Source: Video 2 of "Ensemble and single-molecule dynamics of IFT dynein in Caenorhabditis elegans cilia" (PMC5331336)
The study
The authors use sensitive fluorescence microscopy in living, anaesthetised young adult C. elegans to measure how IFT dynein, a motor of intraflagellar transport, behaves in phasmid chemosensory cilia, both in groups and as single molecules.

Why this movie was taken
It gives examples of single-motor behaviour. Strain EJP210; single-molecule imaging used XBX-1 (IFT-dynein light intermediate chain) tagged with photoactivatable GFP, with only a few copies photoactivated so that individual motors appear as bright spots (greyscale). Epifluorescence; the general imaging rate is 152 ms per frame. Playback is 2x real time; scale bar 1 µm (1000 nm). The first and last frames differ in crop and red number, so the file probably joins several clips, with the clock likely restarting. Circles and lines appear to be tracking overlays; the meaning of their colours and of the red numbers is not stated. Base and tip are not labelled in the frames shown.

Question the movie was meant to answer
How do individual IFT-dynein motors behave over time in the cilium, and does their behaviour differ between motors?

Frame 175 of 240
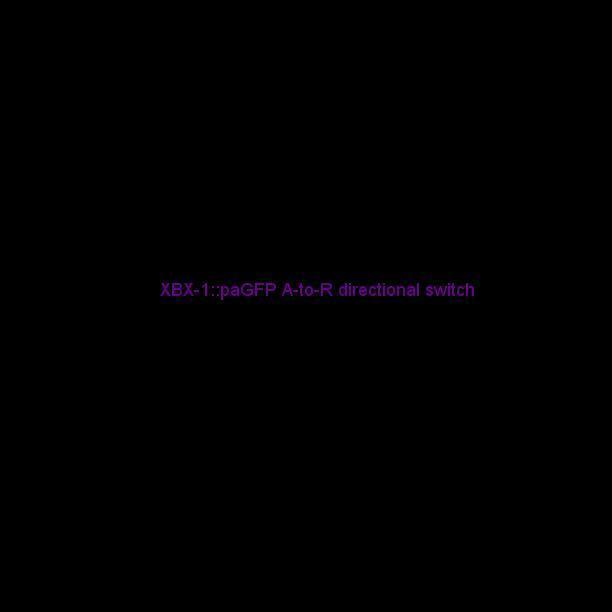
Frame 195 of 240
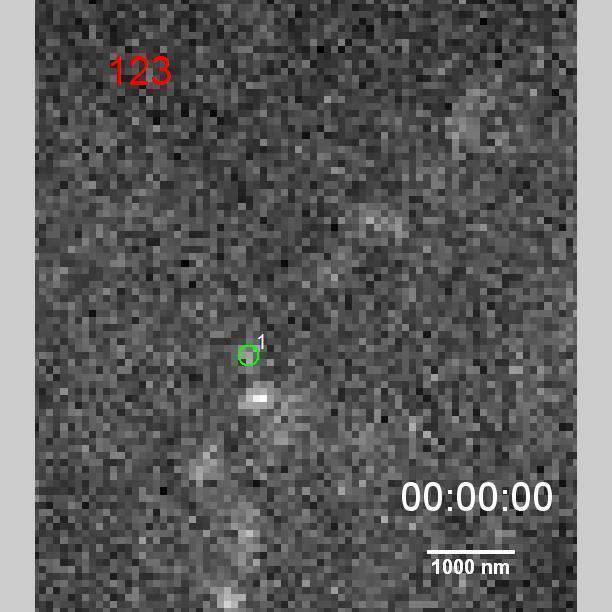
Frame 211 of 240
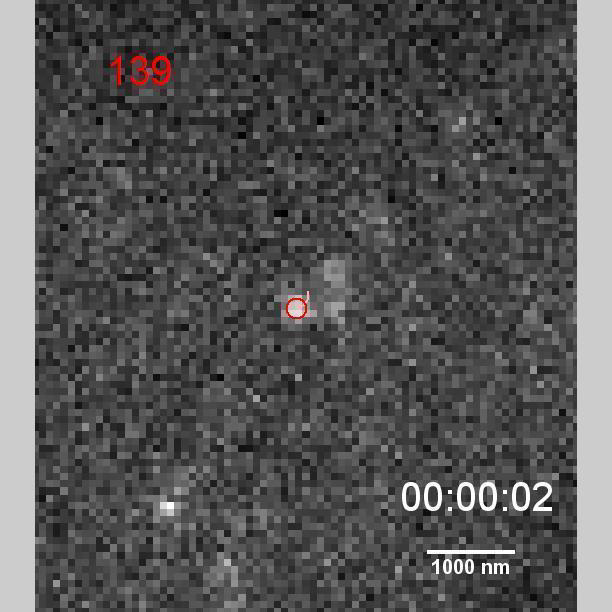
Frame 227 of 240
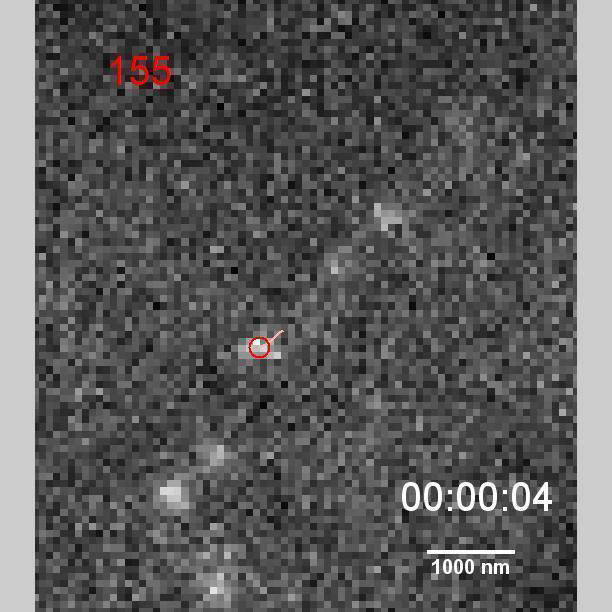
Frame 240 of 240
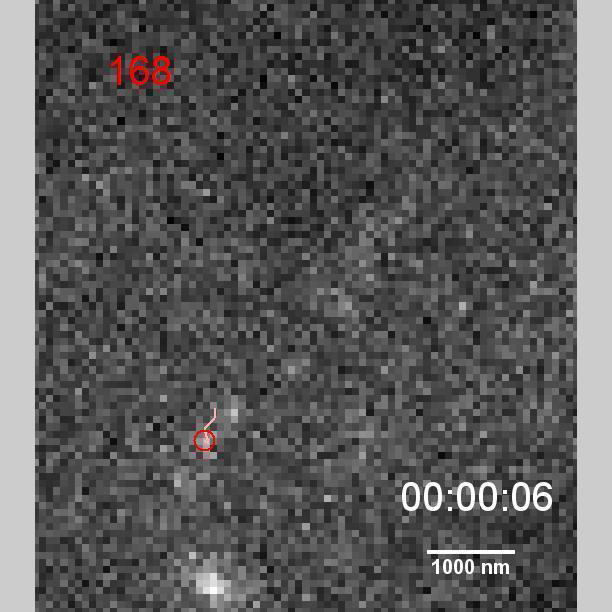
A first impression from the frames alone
A second XBX-1 spot in a parallel lane catches up with the tracked dynein at the turn, so the reversal could include a crossing or identity swap. Seen: two spots lie side by side, about 0.5 µm apart, behind the tracked dynein at frames 197, 201 and 204. The one in the side lane moves tipward. Extrapolated, it would reach the tracked motor near frame 208, and a spot just tipward of it at frame 211 then runs on to where it stalls near 222. Linking these positions gives about 2.7 µm in 3.8 s, near 0.7 µm/s, which is plausible for transport. The notes treat the passing spot as traffic past the turning point but do not trace it back to the side lane. Inference: it may belong to the other cilium. If so, it says little about whether the track under the tracked dynein was clear. If the lanes overlap at the turn, the tracker could have swapped molecules: the tracked motor continues tipward while the slower follower, or a returning motor, takes over its label. The apparent pause-free turn is the feature a swap would mimic. A real reversal remains the simpler reading.

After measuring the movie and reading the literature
A neighbour passes the turning motor; swap unlikely
In the one clip of a dynein turning round, a second, usually dimmer dynein spot overtakes it in a lane about 0.4 µm to the side, probably the neighbouring cilium; it is lost for two frames at the crossing, but position and brightness make a mix-up of the two unlikely.

The question is whether this example of a dynein reversal could be two molecules exchanging a label. It is one event, in one cilium pair, out of 34 such turns in the paper.

The evidence that goes against a clean answer comes first. At frames 208 and 209, the moment of crossing, the passing spot is not reliably found. This is not merely poor sensitivity: spots of its normal brightness injected beside the tracked spot were never read as absent, 0 of 22. It dimmed, strayed or merged. The tracked spot is also broader at 208. Identity through the crossing is therefore inferred, not watched.

What is seen on either side is clear. The tracked motor runs tipward, slows over frames 205-207 and returns. A second spot follows in a lane to its right, behind it in 6 of 6 frames 202-207 and ahead of it in 3 of 3 frames 210-212, never closer than about 0.40 µm when resolved. The first reader's overtaking is thus right.

A swap would require about 0.45 µm of mostly sideways movement in one 152 ms frame. The tracked spot is the brighter of the two in 5 of 5 frames compared before and 6 of 6 after, but its advantage falls from 1.82-fold to 1.46-fold, and one of the cross-comparisons is inconclusive (p=0.052). Brightness is support, not proof. I put a swap with this spot at about 4%.

The spot just tipward of the turn at 208-213 is mainly a third one, coming down from the tip in the tracked motor's own lane; the first reader's linked path merges two spots. It remains tipward when the tracked motor is already returning, so it is a poor swap partner.

The tracked motor returns 78 nm to the side of its outward path. About 29 nm of that is image shift by background registration; the rest is close to the paper's 40 nm accuracy.

That the side lane is the other cilium is likely but untested. Lanes 0.32-0.45 µm apart around the turn close tipward, and two bases are visible, as in Fig. S1B; mean-image fits nearer the bases are irregular.

The paper plots this turn at 3.65 µm and centres its overlap correction at 3.5 µm. Crossing is not discussed in the passages read, and I found no swap test. The nearest opened work is the source itself. The reversal probably stands; the passing traffic is ordinary, and how often crossings affect other turns is unknown.

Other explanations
1. T/S swap: about 4%. For: 2-frame loss of S, broad T at 208, reduced brightness contrast after, p=0.052. Against: the 0.45 µm mostly sideways jump, T brighter in 11 of 11 frames compared.
2. Swap in T's own lane involving U or a hidden motor: about 3%. For: U shares the lane (n about -0.5); faint light bridges T and U at 207-208. Against: U approaches from the tip and is still about 0.64 µm tipward at 209, so a further unseen motor is needed.
3. Same cilium, another microtubule: about 20%. For: the mean-image lanes also narrow baseward. Against: 0.32-0.45 µm near the turn exceeds a usual cilium width of about 0.25 µm (established knowledge); two bases are visible.
4. S before and after are different molecules: about 25%, because S vanishes for two frames. This would not alter T's reversal.
5. Noise or repeated frames: excluded for S at 207 and 210-212 (amplitude above the 99th percentile in 4 of 4); all 45 consecutive frame differences are well above zero.

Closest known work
PMC5331336 (opened; source and nearest): same trajectory, overlap of the two cilia stated for simulations. Left as new: only the frame-by-frame account of passing traffic at this one turn and an imperfect swap check.
PMC11043347 (opened, passages): PHA/PHB cilia pairs, single molecules tracked in one designated cilium. It cites Zhang 2021 PNAS on turnarounds (detach, diffuse, reattach); that paper was not opened.
PMC9300729 (opened, passages): spline coordinates for each cilium; cites Mijalkovic 2018 on tip turnarounds, not opened.
PMC13717127 (search abstract only): linking ambiguity in crowded tracking is a general known problem.

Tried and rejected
Single-spot fits through the turn do not settle identity. Two-spot fits without U gave T-S 0.24-0.26 µm at 208-209; three-spot fits 0.27-0.30, S still weak, so neither is used as a separation there. Base spot as drift marker: rejected (moving traffic); replaced by background registration (interleaved-frame control 0.0 px; injected 1-px shift recovered; bootstrap 0.31±0.16 px sideways). My first draft called S's trace kink-free and T nearly twice as bright both before and after: both were too strong (gap at 208-209, stall at 210-212; ratio 1.46 after). Mean-image lane fits do not diverge steadily towards the bases. U path rechecked by a maximum-sum trace anchored by hand at frame 211. Raw data, sparser activation and a cilium marker could not be tested.

